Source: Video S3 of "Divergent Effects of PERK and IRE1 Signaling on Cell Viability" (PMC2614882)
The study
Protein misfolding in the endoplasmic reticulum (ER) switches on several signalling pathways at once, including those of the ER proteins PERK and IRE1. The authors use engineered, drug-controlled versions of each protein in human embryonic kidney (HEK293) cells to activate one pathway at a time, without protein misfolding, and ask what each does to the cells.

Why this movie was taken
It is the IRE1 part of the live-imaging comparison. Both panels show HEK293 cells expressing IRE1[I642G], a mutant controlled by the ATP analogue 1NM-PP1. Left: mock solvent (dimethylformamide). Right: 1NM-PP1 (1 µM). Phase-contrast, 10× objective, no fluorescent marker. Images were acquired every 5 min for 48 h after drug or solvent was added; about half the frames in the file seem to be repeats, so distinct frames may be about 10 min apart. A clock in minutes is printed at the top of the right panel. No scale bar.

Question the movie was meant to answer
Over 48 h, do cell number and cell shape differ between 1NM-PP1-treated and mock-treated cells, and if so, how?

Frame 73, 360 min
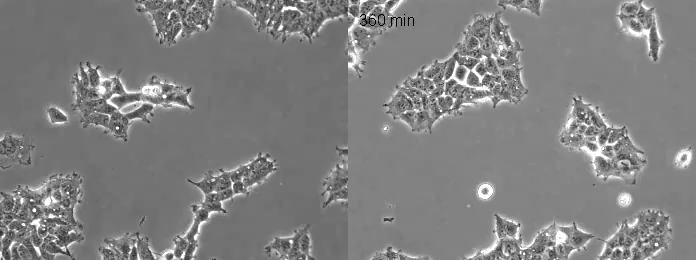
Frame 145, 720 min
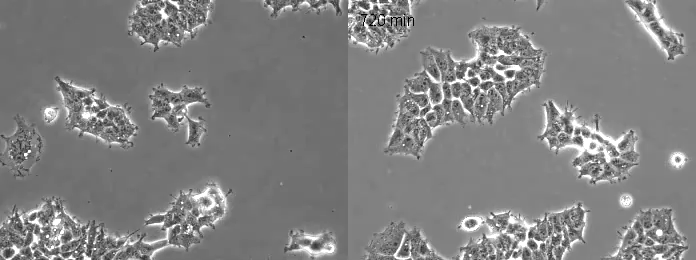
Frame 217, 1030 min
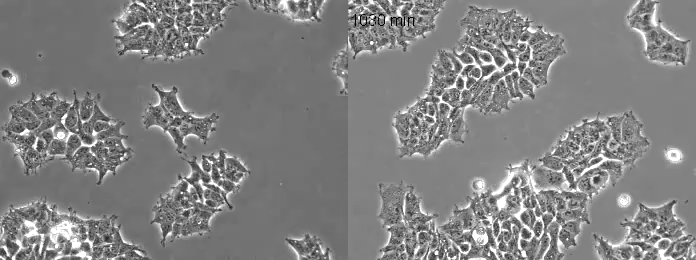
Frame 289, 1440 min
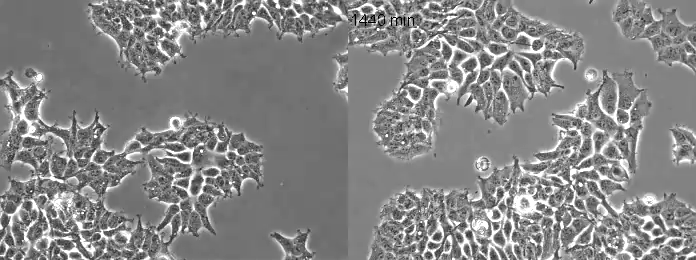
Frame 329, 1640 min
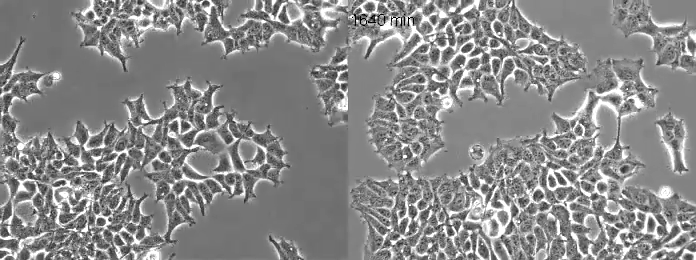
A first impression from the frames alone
The treated field's lead looks like a rate difference, not a fixed delay, and mock may be the slow one. The coverage estimates in the notes suggest that mock repeats the treated course later, by a growing interval. Treated is about 46% at 720 min, and mock about 42% at 1080. Treated is about 59% at 1080, and mock about 61% at 1640. Treated is about 74% at 1440, and mock about 75% at 2090. Treated is about 82% at 1640, and mock about 85% at 2460. The lag therefore grows from under 6-7 h to about 13 h. A pure settling or plating delay should give a constant lag, so a slower expansion rate in mock is likelier. From 360 to 1440 min, after settling, treated roughly doubles, which is unremarkable for HEK293, while mock grows about 1.5-fold. The difference may therefore be mock cells expanding slowly (cells lost from view, local death, retraction) as much as IRE1 speeding up treated cells. XBP1 output easing secretory load is one possible growth benefit. Coverage mixes division, spreading and migration across the borders, and there is one field per condition.

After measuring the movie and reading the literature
Treated cells lead, but not by steadily widening margin
In one pair of movie fields, untreated cells cover the dish about seven hours later than drug-treated cells, and because the delay widens only once the fields are more than about 60% full, the movie does not show that untreated cells grow more slowly.

Per-cell division and death could not be measured, and there is one field per condition, so no test here can settle rate against delay for these cells in general. What follows describes one treated and one mock field.

The dish in which IRE1 is switched on fills first: 0.72 against 0.52 coverage at 24 h. The reader proposed that mock falls steadily further behind. It does not. At equal coverage mock trails by 390-450 min from 0.35 to 0.55, and the gap widens only from about 0.6, to 857 min at 0.85, at three of three thresholds. The lag is flat over 0.40-0.55 in four of five overlapping sub-windows; the top half is the exception, and the delay ranges from about 4.5 to 10 h among the four. Up to 0.55, a pure delay fits three times better than a pure rate change; up to 0.80 both are needed.

Between 15 and 24 h coverage doubles in 13.2 h treated and 13.6 h mock, but mock is faster in two of four halves and slower in two. The reader's 1.5-fold figure is right, but averages a stall with later expansion.

Clumps crossing the borders contribute to the early gap: one mock clump slides out at the upper right, while most of the treated rise at 9-18 h lies in its bottom strip. Optical flow was too inconsistent to apportion this. Colonies wholly in frame grow, per 12 h, 1.27-1.34-fold in mock (n=1) and 1.36-1.38 and 1.13-1.15 in treated (n=2): no sign of a slow mock, but too few to show equality.

Against this reading, mock is slower at matched coverage 0.50-0.65 (19.9 against 12.0 h doubling), half-field folds of mock and treated do not overlap over 6-24 h, and a faint cleaved-PARP band appears in these cells before drug. Yet mock fields across the three movies double in 17, 33 and 28 h, so fields vary widely.

The paper already reports the lead: 165% of mock at 24 h and 141% at 48 h, with no gain in parental or kinase-dead cells, from 3-6 experiments. A sustained rate advantage should widen that ratio, though crowding could shrink it.

Conclusion: the lead is confirmed and known; the growing lag is confined to crowded fields; a general rate difference with a slow mock is not supported, nor excluded. Labelled nuclei followed in many fields would decide it.

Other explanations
1) IRE1 activation truly raises cell number. For: Fig 3C, 165% of mock at 24 h, no gain in parental or kinase-dead cells, 3-6 imaging experiments. As a sustained rate gain it is opposed by the fall to 141% at 48 h and by the larger late gain of mock in the proxy (x1.59 against x1.23), though crowding of treated cells could cause both. Likely true as an early advantage; not measurable from this pair.
2) Mock is abnormally slow (reader). For: x1.53 against S1 mock x2.18 over 360-1440 min; mock slower at matched coverage 0.50-0.65; slower in the top and right halves; a faint cleaved-PARP band in I642G cells at 0 h, absent at 48 h of drug (one lane). Against: whole-field expansion equals treated over 900-1440 min; 720-1440 fold 1.67, treated 1.75, S1 mock 1.66; S2 mock slower still; bright refractile area is lower in mock than treated until about 2500 min (crude, includes halos). About 20%.
3) Saturation alone. Explains widening near 0.9 coverage but not its onset near 0.6. Part of the answer.
4) Sampling within and between fields. Half-field 360-1440 folds: mock 1.27-1.74, treated 1.77-2.68, S1 mock 1.42-3.55. The mock and treated ranges do not overlap, which speaks for a difference between these two fields; S1 mock alone spans nearly both.

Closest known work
PMC2614882 (source, opened) is nearest: same cells, drug and movie; reports the treated lead and plots its decline by 48 h. What is left is only the lag-against-rate description of one field pair. PMC9883479 (opened in passages): CHO cells overexpressing MYC and/or XBP1s; growth gain attributed to MYC, no relation of XBP1s mRNA to growth; different cells, no lag/rate test. Not opened, listings only: PMC5485976 and PMC3541046 (XBP1 knockdown, or a reported XBP1 inhibitor, and reduced proliferation), PMC6527382 (confluence used as a migration measure). PMC3670588, recalled as the 2007 I642G paper, was unavailable and not tested.

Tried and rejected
First end-point comparison of colonies (180 to 900 min: mock x1.29, treated x1.28 and x1.01) overstated mock; dense sampling at three thresholds replaced it. Some points were excluded there: 43-48 of 51 mock time points used; the treated main colony was isolated at 37-43 points. Global registration for stage drift failed on a library argument and was not repeated; median flow showed only isolated shifts over 3 px per 20 min. Two flow runs gave no output. Border flux by optical flow gave +0.11 treated and +0.02 mock over 540-1080 min, but in validation it matched 4 of 6 synthetic shifts to about 5% and underestimated 2 of 6 by about half. It also disagreed between frame steps (mock cumulative +0.126 against +0.067 at 720 min), and reported net influx into mock while its coverage fell. It is therefore not relied on. Divisions and deaths were not counted: rounding cannot be told from debris and halos here. No consecutive frames differed by less than 0.5 grey levels, so exact repeats were not confirmed. Searches found no lag/rate analysis.

